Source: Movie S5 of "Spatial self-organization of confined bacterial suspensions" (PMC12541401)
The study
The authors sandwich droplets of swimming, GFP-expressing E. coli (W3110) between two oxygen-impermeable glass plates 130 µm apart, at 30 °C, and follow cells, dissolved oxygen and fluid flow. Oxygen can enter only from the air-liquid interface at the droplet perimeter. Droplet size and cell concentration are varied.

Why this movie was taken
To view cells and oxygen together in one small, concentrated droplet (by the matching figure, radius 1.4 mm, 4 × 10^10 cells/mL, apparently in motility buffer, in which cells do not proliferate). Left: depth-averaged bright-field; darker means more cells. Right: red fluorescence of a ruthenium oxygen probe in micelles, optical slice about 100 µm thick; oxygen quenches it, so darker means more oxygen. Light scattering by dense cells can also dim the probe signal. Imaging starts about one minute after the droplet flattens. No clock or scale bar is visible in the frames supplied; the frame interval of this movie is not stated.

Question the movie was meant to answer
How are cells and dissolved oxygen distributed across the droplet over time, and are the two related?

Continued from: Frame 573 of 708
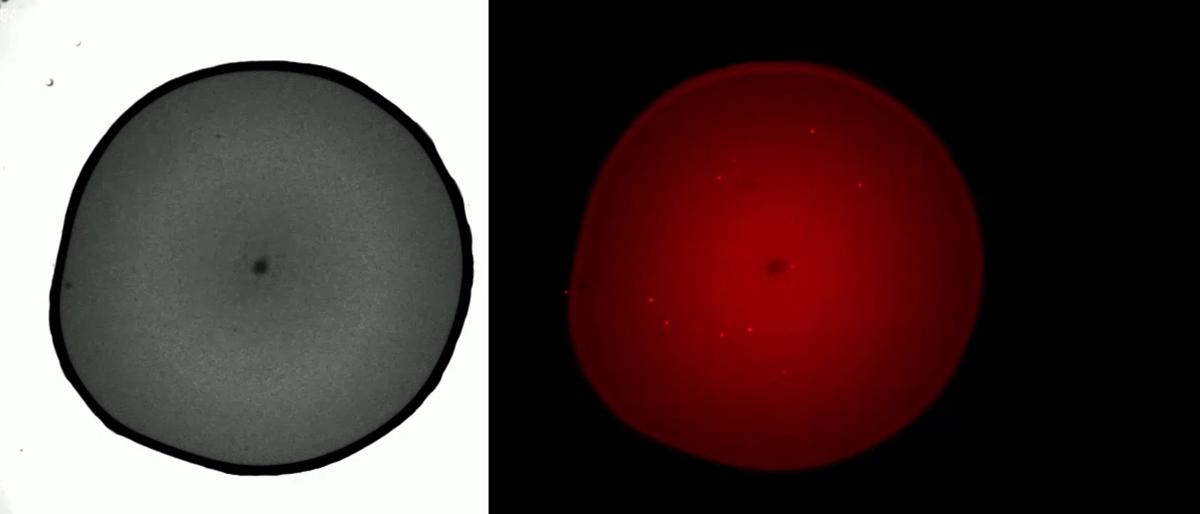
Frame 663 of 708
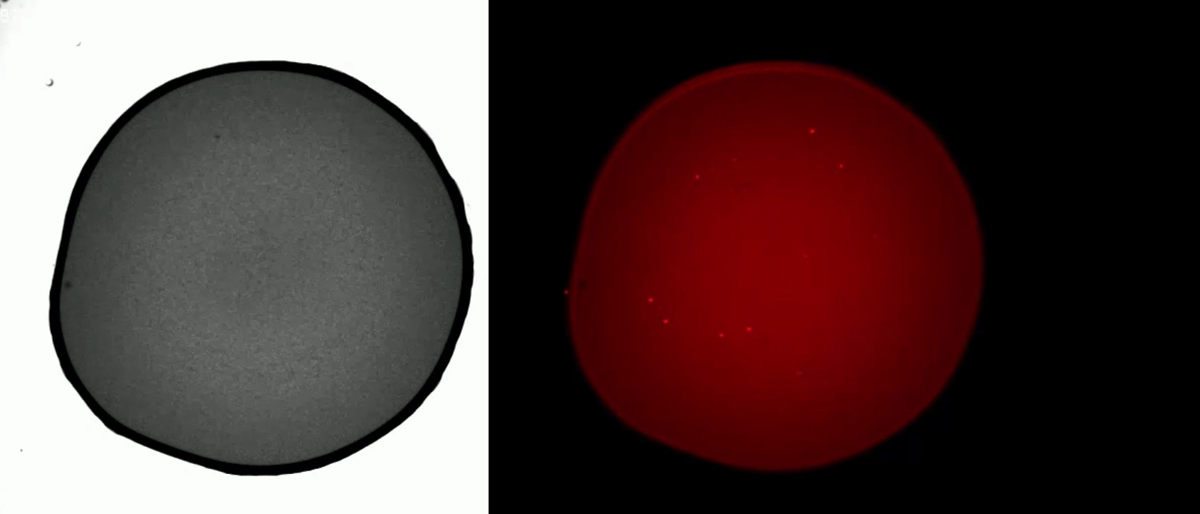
The swimmers have dispersed the last of the core and are settling into a new distribution that follows oxygen. The last remnant vanished within the first few frames, and the cell-rich zone left around it then spread out. What remains is not uniform: cells are sparsest through the central region and rise smoothly outward, to absorbance about a third higher near the perimeter, all the way around. Swimmers probably now roam the whole droplet and gather toward the air–liquid interface by weak aerotaxis, with no pocket left to trap them.

The oxygen gradient is flattening. The probe dims at the centre, fastest early on, while it brightens near the perimeter and its average over the droplet hardly changes. Photobleaching would have lowered that average, and thinning of the central cells should have brightened the centre, so oxygen is probably rising there and falling near the perimeter. Active mixing may carry oxygen inward, and more respiring cells near the interface may consume more of it; redistribution of the probe itself cannot be excluded. The remaining gradient suggests continued respiration.

The counterclockwise current continues: four specks, from the centre to the outer region, drifted that way by about 90–180 µm, mostly slowing later. The others are probably stuck to glass.

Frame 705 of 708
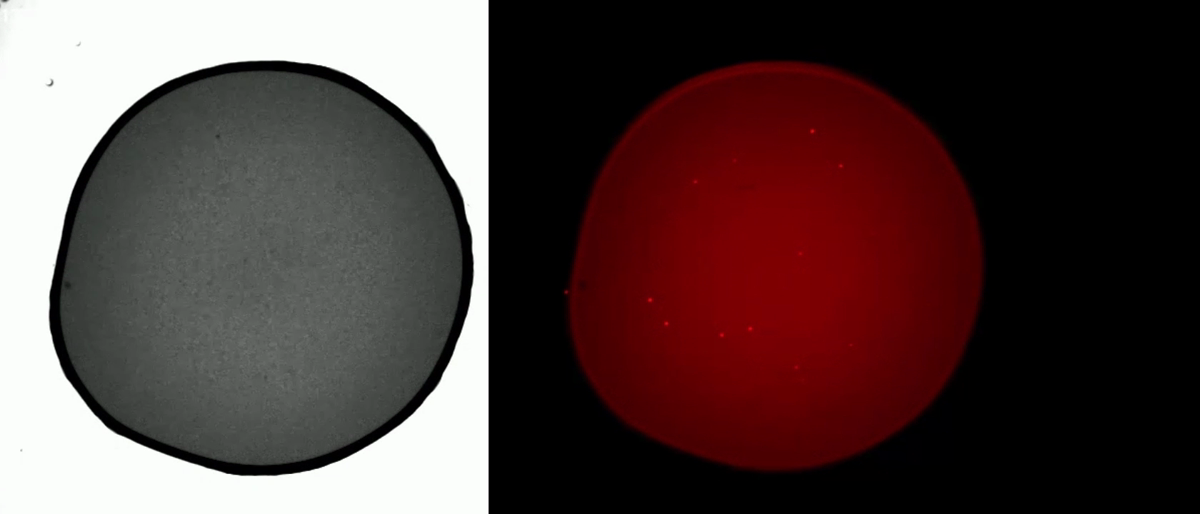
The droplet is approaching a steady state in which cells and oxygen grade in the same direction. Cells remain denser toward the perimeter, with absorbance about a third higher than in the central region, and this tilt barely changes. It is broad and present all round, so it is more than a dark meniscus; weak aerotaxis probably maintains it against the swimmers' own mixing.

The probe stays brightest in the middle and dims outward. The slow flattening of the oxygen gradient continues at a reduced pace: the centre dims by another 2–3% while the rim brightens slightly, and the droplet average stays constant. That pattern fits relaxation after the core dispersed, rather than photobleaching or a general fall in respiration. Cells probably keep swimming on the low oxygen remaining in the centre, since no immotile cluster re-forms, but individual swimming is not resolved.

The current is weak. Specks near the centre and in the outer region crept counterclockwise by about 10–35 µm, slower per frame than before, while another drifted some 40 µm inward.

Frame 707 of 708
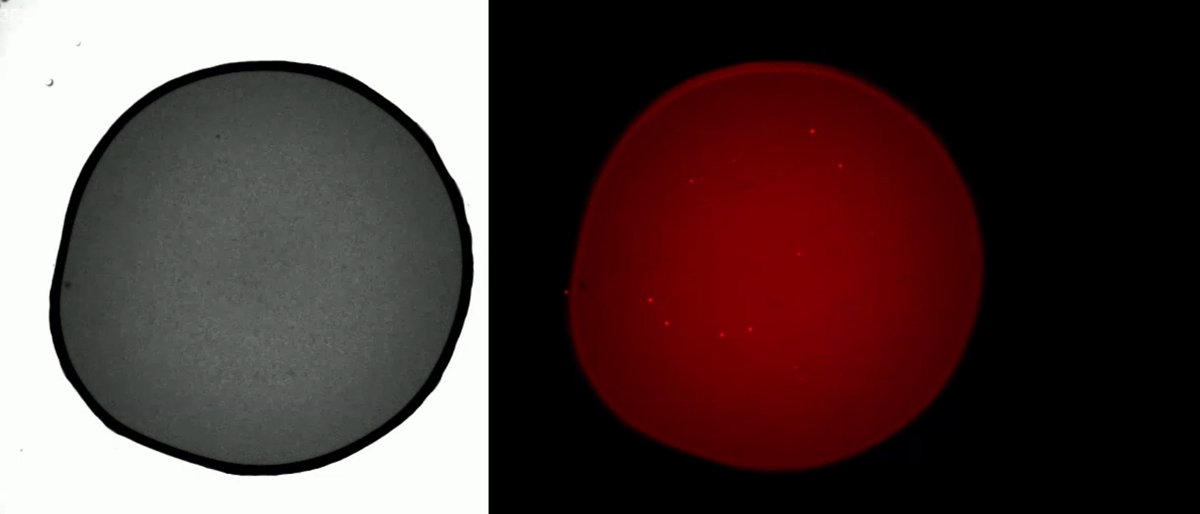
The suspension holds its mixed state: over these two frames cells stay slightly denser toward the perimeter, the probe still dims from the centre outward, and no dense cluster re-forms. Respiration therefore still appears to balance oxygen entry closely, though so short an interval cannot reveal slow drift.

The fluid is probably still being stirred by swimmers. One speck in the outer region jumped about 25 µm, partly away from the centre, and one near the centre moved about 10 µm, while most others stayed within about a pixel and may be stuck to glass. The fine cell texture also rearranged, as expected from collective swimming, but noise and compression could do the same.

I would revise my reading of a weak, slowing current: a 25 µm step in two frames, against net shifts of 10–40 µm over the previous 42, suggests fluctuating motion whose net displacement understates the stirring.

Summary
E. coli in this droplet swim on respiratory energy while consuming oxygen that enters only at the perimeter. The clipped clock advances 7.7 units per frame; if these are seconds, the movie lasts about 90 minutes. At frame 1, respiration had probably already emptied the interior of most oxygen, leaving a quenched rim 200–300 µm wide. By frame 25 (3 min) the rim had cleared by nearly a quarter and dense suspension filled a circular core, probably because swimmers crossing inward lost motility and stayed.

From frame 25 on, the core shrank and its ring darkened, but the widening rim gained cells at a nearly constant average density. The core was thus both compacted and, except around frames 169–235 (22–30 min), losing cells. Its retreat was slowest then, and afterwards quickened. A haze ringed the edge by frame 235, and the rim became markedly greyer from frame 329 (42 min). By frame 573 (73 min) only a remnant about 100 µm across was left, and it vanished by frame 579. By frames 705–707 cells formed a smooth gradient, with absorbance about a third higher near the perimeter than in the central region.

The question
The movie answers this largely. Early on, cells leave the oxygenated rim and a dense, oxygen-poor core forms (frames 1–25). Outside the core, cells then increase toward the perimeter together with oxygen (from frame 75), and this relation remains at the end (frames 663–707). Between the two lies a probe-bright, cell-poor band that the core leaves behind as it retreats (frames 121–415). Low oxygen is therefore not sufficient for accumulation: the dense core and the sparse band are both oxygen-poor on this probe. Oxygen inside the core is uncertain, because dense cells dim the probe there. The signal is uncalibrated and swimming is unresolved, so this movie alone cannot show whether oxygen loss immobilises cells. In the study's close-up Movie S3, core cells barely change position between frames while rim cells move freely, which supports it.

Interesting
The core dissolved without visible reoxygenation at its edge (frames 235–579). Swimmers may erode it mechanically, as collective flow does to immobilised patches in Serratia swarms (PMC6299137), or trace oxygen may revive its cells; the study's simulation in Movie S12 places the edge at an oxygen level below 0.01% of saturation, where this probe would probably show no change. I am confident of the dissolution, not the mechanism. In the large droplet of Movie S2 the core persists, so droplet size or concentration matters. Tracking sparse labelled cells at the edge with a more sensitive oxygen probe, and comparing mutants lacking cytochrome bd, would help.

The core developed a dense ring around a paler centre, with radial streaks (frames 25 and 121) and dark patches (frame 235). Sinking cells may drive slow convection, or swimmers may compress the core's outer layers. The pattern is clear; either cause is a guess. Confocal depth sections, density-matched medium and thinner gaps would test convection.

Specks outside the core drifted counterclockwise through much of the movie, at times by 150–300 µm (frames 75–169 and 329–483), at roughly 1 µm/s or less, later fluctuating. This may be collective swimming that breaks left–right symmetry. I am moderately sure of the drift, but few specks moved. Repeat droplets, many tracer beads and a non-motile control would show whether the direction is consistent and needs swimming.

